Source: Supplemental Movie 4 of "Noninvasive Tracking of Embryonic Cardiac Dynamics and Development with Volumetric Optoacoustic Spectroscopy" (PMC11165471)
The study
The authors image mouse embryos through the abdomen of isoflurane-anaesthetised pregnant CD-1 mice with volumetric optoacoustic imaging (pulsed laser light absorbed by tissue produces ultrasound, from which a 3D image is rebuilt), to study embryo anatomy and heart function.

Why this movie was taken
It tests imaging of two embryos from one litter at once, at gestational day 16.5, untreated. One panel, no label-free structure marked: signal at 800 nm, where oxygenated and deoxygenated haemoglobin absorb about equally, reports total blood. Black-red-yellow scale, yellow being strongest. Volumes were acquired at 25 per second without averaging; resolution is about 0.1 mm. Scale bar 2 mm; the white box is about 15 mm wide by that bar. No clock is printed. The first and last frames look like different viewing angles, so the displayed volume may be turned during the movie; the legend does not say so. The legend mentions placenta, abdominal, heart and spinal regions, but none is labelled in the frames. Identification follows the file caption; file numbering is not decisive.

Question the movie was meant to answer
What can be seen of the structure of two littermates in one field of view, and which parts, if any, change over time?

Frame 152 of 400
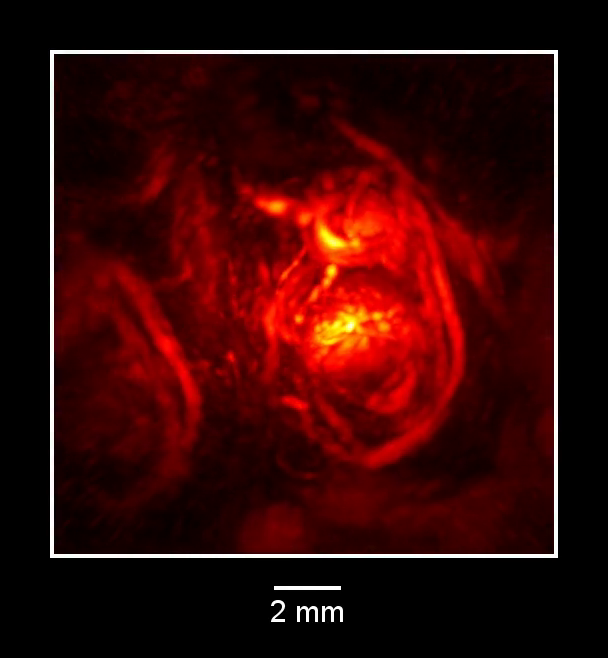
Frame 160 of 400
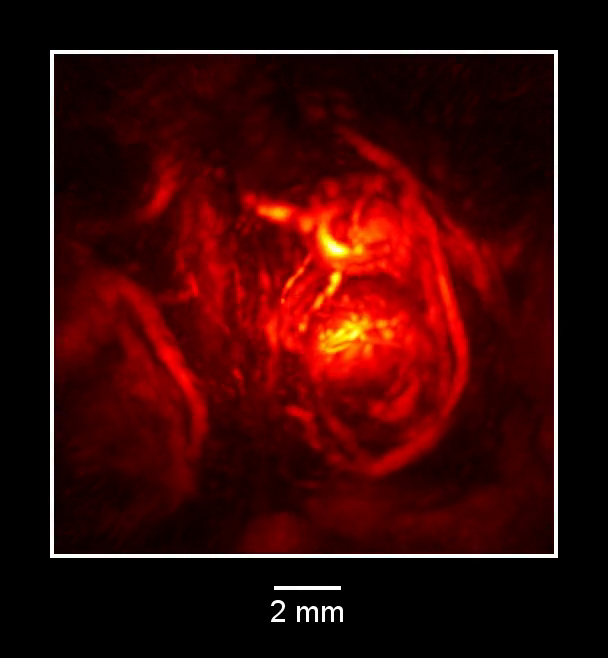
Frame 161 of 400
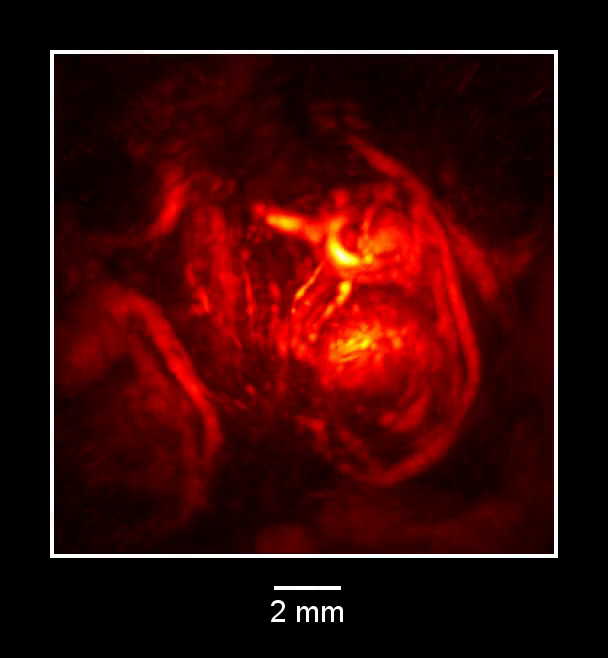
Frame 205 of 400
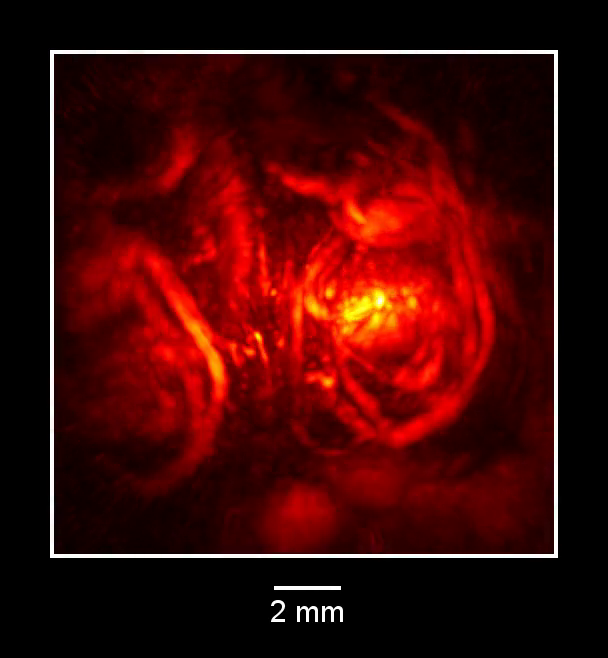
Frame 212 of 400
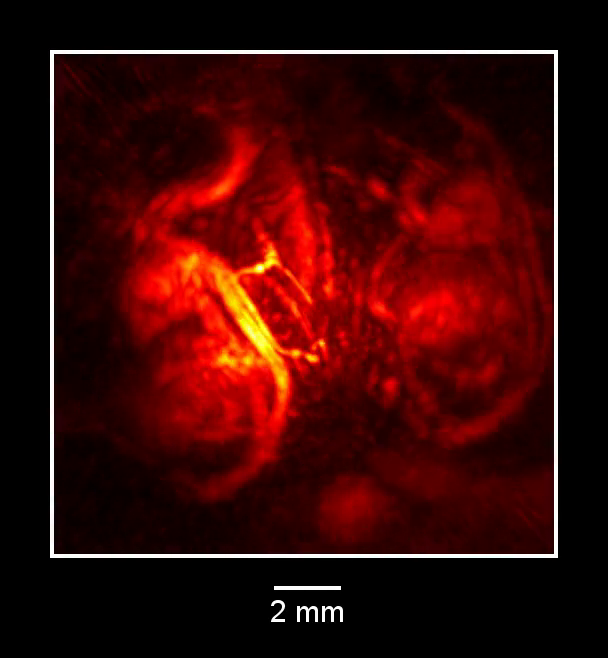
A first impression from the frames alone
Both littermates may share a matching ventral vessel route between heart and liver. The notes treat the opposite littermate's beaded vessels and the first littermate's thin vessel separately, but the layouts match. In each fetus a beating heart lies above a liver-like mass with linear vessels. A curved double band runs along one side, and one or more thin vessels cross from beside the heart to the mass on the other side. In both, the thin vessels become clear when that fetus is the strongest and best-placed one. If the double bands are the backs, the first littermate's back faces its sibling's belly, and the beaded vessels and the thin vessel are probably the same ventral system (body wall, umbilical or vitelline). The layout is seen; the vessel identity is inferred.

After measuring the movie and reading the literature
Two mouse littermates show similar ventral vessels
Both of the two mouse fetuses show the same ordinary layout, heart above liver with a curved band on one side and thin blood vessels on the other, but a flat projection cannot show that these are the same vessel or that they join heart to liver.

The deciding test, tracing each vessel in 3D to its two ends, cannot be run on a flat movie. No vessel was shown to join heart to liver (0 of 2 fetuses), and whether the two fetuses show the same vessel is untested.

The layout is real in 2 of 2 fetuses. In each, one compact area pulses at about 2.5-2.6 Hz above a larger mass crossed by linear vessels; a curved double band lies to the image right and fine vessels to the left. The display is mainly panned from one fetus to the other: left and right regions slide by nearly equal amounts. Breaths are an exception, moving the left region more (38 against 21 px), so tissue also shifts or deforms. Panning explains why each fetus's vessels appear when that fetus is well placed, and suggests both are seen from about one direction.

The dorsal-ventral reading is likely but inferred. The paper labels the spinal cord on the far side of a fetus from the umbilical cord. In the first littermate vessels converge opposite the band and appear to send a trunk into the liver, as at an umbilicus. No such convergence is resolved in the sibling.

The vessel match is weaker. By hand, the first fetus's single vessel and the sibling's two lines run at similar slants, and its sideways offset lies between theirs. But I chose the endpoints, the automatic heart centre failed, and one sibling trace missed its line. Number, beading and contrast differ, and the first fetus's vessel starts level with the heart while the sibling's lines start about a third of the way down. The umbilical vein is an unlikely identity in the first fetus, because a separate trunk looks like it. Body-wall vessels fit best; folded forelimb vessels are a serious rival, and another fetus has a tortuous vessel reaching the cord region.

The source paper already pictures this anatomy. Figures 1C and S1 at GD16.5 give almost the same view with thin vessel and convergence, and GD17.5 a similar line. In Figure S4B an arrow marks a vessel beside the heart, called oxygenated in the supplement. In what I read, the paper does not name it or compare littermates. What remains is that two untreated fetuses of one age look alike in normal anatomy, which is expected.

The stored 3D volumes could show whether each vessel lies in body wall, limb or cord.

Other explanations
Identity of the thin lines:
1. Forelimb vessels folded over the chest (about 25%). For: several parallel fine lines, and in the first fetus a comb of short bright strokes near the vessel's end, which could be a paw. Against: the first fetus's line stays close to heart and liver margin.

2. Umbilical or vitelline vessels crossing in projection (about 20%). For: in S2 a tortuous vessel runs between heart region and cord. Against, for the umbilical vein: its probable trunk in the first fetus is a separate line with a different direction.

3. Maternal or uterine vessels between the sacs, at least for the opposite fetus (about 10%). For: many fine lines lie between the fetuses. Against: by eye the two main lines keep their place relative to that fetus at frames 150-196, including the breath at 161; nearby tissue moves too.

4. Artefact (about 5% for the lines; beading may partly be limited-view reconstruction). Against: by eye they persist while their position in the field changes.

Separate question: the two fetuses show different vessels matched only by projection (about 50%, overlapping the identities above). For: number, beading, contrast and start level differ, and the convergence is seen in 1 of 2.

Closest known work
PMC11165471 (source; opened): nearest. Same layout in Figures 1C and S1, and a vessel beside the heart marked as oxygenated in S4B; in what I read it neither names the vessel nor matches littermates. Left as new: only the side-by-side remark for 2 fetuses, with the vessel match untested.
PMC6804938 (opened, keyword passages): optoacoustic sections of pregnant mice, with placenta, head, spinal cord and heart labelled and the heartbeats of two embryos measured. Same: two fetuses of one mother. Differs: no ventral vessel route in the passages read.
PMC5709407 (abstract opening only): in utero ultrasound vector flow in mouse embryos; not checked for this vessel.

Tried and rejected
Library phase correlation gave zero shifts (locked to the fixed box) and failed on an argument; replaced by windowed cross-correlation inside the box. Pulsation maps without registration were spoiled by the pan. Body-frame values printed in a check were rejected because the heart centre was misplaced; trace B there missed the brightest line. No null distribution was made for the slants and offsets. Heart rates were not compared, the windows being too short. Searches returned no paper that I recognised as naming this vessel in mouse fetuses; they cover titles and abstracts only.

